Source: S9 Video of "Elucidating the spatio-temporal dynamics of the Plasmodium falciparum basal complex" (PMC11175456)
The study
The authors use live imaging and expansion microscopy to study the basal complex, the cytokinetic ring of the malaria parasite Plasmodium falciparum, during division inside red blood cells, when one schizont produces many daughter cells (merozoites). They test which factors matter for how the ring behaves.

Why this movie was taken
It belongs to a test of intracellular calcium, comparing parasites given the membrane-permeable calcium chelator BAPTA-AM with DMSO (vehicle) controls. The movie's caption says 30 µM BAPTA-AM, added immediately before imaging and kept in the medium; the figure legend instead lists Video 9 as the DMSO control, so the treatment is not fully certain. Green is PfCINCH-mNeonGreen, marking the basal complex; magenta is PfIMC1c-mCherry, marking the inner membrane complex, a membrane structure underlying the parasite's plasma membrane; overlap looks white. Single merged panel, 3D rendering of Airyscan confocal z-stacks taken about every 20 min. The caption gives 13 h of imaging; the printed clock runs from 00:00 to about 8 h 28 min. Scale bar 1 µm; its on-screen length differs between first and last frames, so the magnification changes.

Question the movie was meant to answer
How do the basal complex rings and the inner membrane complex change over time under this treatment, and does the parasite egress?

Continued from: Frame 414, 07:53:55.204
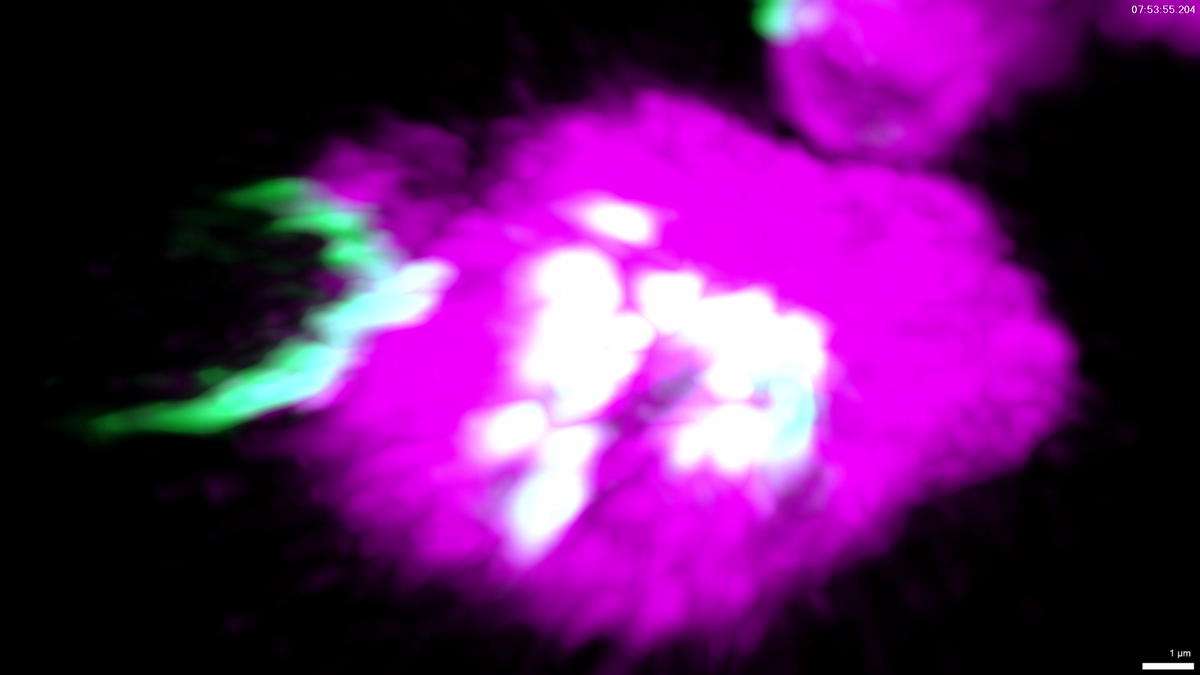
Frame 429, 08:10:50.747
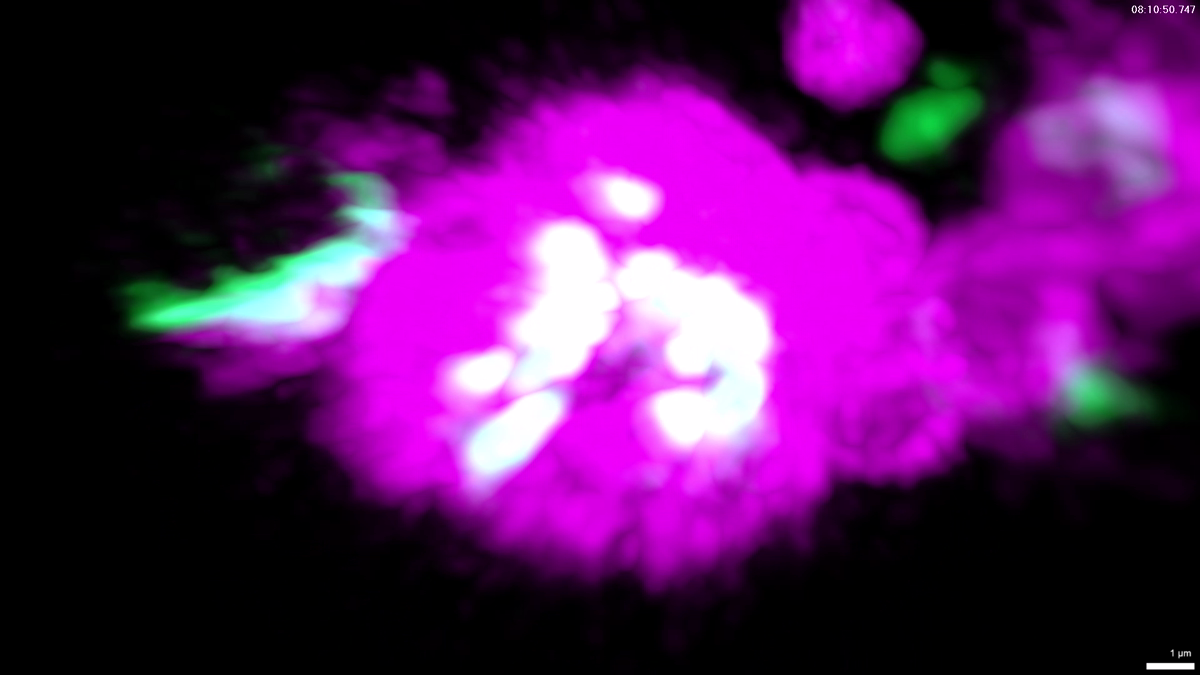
The schizont's core is still in its late, packed state at 491 minutes. Its PfCINCH arch and outlying clumps keep their layout around the PfIMC1c-poor space, which has not clearly narrowed further. The notch in the second cluster is open again as a curved cleft running between two clumps into that inner space, so it is probably a gap between groups of contracted basal complexes rather than the opening of one ring. Contraction is probably finished or stalled, with no recognizable open ring.

The change is on one flank, where the dense PfIMC1c mass ends nearer the arch, beyond the small drop in magnification. Dimmer rounded profiles with weak PfCINCH overlap now adjoin it. I had assigned the flank lobes to this schizont; this weakens that, since part was probably an adjoining parasite that shifted when others drifted in. Partial loss of daughters is possible, but no scatter of merozoite-sized bodies appears and the rest stays intact, so egress is not shown. The nearby PfCINCH body lacking PfIMC1c has no visible origin in this schizont.

The opposite PfCINCH band loses one arm and becomes a single bar edged with PfIMC1c, but remains attached. Blocked egress and immaturity remain indistinguishable.

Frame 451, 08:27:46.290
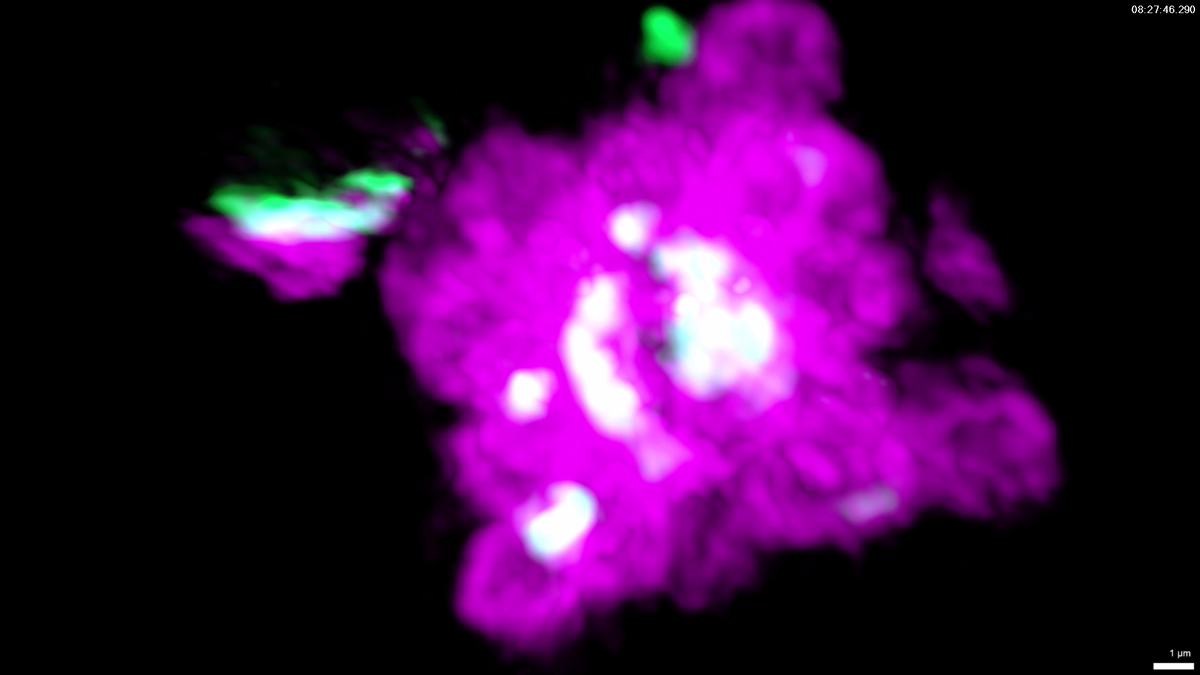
The schizont makes its most abrupt late change: its daughters loosen within one 17-minute step, possibly at the start of egress, but they do not disperse. At matched magnification the smooth packed mass becomes lobed and about a third longer along one axis, part of which may be an adjoining body. Its less saturated PfIMC1c now outlines rounded bodies, some near merozoite size.

The PfCINCH arch gives way to a curved strip and a compact cluster across a dark gap, and the outermost clumps lie about 40% farther apart, as if groups of basal ends are separating. One lower lobe keeps PfCINCH at its inner end and scaffold outward, the polarity expected of a daughter group.

Vacuole swelling or loss of membrane confinement could cause this, but no membrane is labelled; turning, or new neighbours pressing in, could too. In other work, schizonts loaded with BAPTA did not enter the swollen, flower-like form that precedes egress by minutes [PMC3564835], so if this is that form, effective calcium chelation here is unlikely. The flank band now sits across a narrow gap, weakening its attachment.

By the final clock time, scaffold growth and probable contraction have occurred, while complete egress has not been shown. With treatment uncertain, incomplete egress cannot be attributed to BAPTA.

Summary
In this schizont, each daughter merozoite is built behind its own basal complex: the ring widens and moves basally as inner membrane complex (IMC) scaffold forms behind it, then narrows to help separate the daughter. At 00:00 the schizont already has many separate PfCINCH rings with almost no PfIMC1c. The rings hold their width until about 1 h 42 min, then widen from about 0.55 to 0.9 µm, measured through the wall, by 3 h 23 min. PfIMC1c first rises on the rings at about 3 h 23 min and is clear across the schizont by 3 h 57 min. By 5 h 05 min it extends outside them, as expected if daughters elongate outward while basal complexes advance inward. From about 5 h 05 min to 5 h 55 min the PfCINCH territory compacts and brightens and its openings disappear, probably through contraction. The daughters then stay packed until about 8 h 11 min. At 8 h 28 min the mass becomes lobed and looser, but the daughters do not disperse.

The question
The movie answers this partly. Ring expansion (01:42 to 03:23) and PfIMC1c extension outside the rings (03:23 to 05:22) are well supported. Contraction is probable from about 05:05 to 05:55: rings narrow, openings vanish and PfCINCH concentrates, though saturation, crowding and turning prevent proof that individual rings closed. Egress is not shown: daughters remain gathered at 06:46, and the loosening at 08:28 could be early egress, turning or neighbours pressing in. The clock stops well before the stated 13 h.

The companion movie helps with the treatment. Its caption calls it the DMSO control, yet its rings are still open at 11 h, with scaffold already extended and no brightening into clumps. A DMSO-treated schizont of the same line from the cytochalasin D experiment compacts into bright clumps as this one does. The present schizont therefore behaves like a control, and the companion like the blocked one. That favours the figure legend, with this movie as DMSO, and would suggest that chelation spares expansion and scaffold growth but stops contraction. With one schizont per movie this is probable, not certain, and the missing egress here should not be credited to BAPTA.

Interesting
Basal complexes stay open for over three hours before PfIMC1c is detectable on them, while neighbours are already rich in it. A small PfIMC1c-rich body keeps steady brightness from 03:40 to 06:29 as this schizont's signal climbs, so display contrast is not the cause over that period. Schizonts in the companion and jasplakinolide movies also show rings first and PfIMC1c later. In *P. berghei* ookinetes and sporozoites, IMC1c likewise joins the scaffold only after the pellicle forms [PMC4200347]. I am fairly sure of the order, less of the delay. Imaging with PfGAP45 as a second IMC marker would show whether the membrane precedes this alveolin.

Late PfCINCH signal gathers into an arch or clusters around a PfIMC1c-poor gap (06:46 onward). Daughters may face one residual body or more than one basal centre. Size does not require a second parasite, since the mass spans about 8 µm once the unreliable scale bar is set aside. Confidence is low. Plasma membrane and hemozoin imaging, with expansion microscopy of matched stages, could decide.

The packed daughters loosen within one 17-minute step at 08:28. Vacuole swelling or rupture before red cell rupture could do this, but confidence is low: a jasplakinolide-treated schizont in another movie is lobed for about 20 minutes or more without dispersing, so this shape need not mean imminent release. Faster imaging with markers for both membranes, compared with E64 (which blocks red cell rupture) and a PKG inhibitor (which blocks earlier egress signalling), would test it.

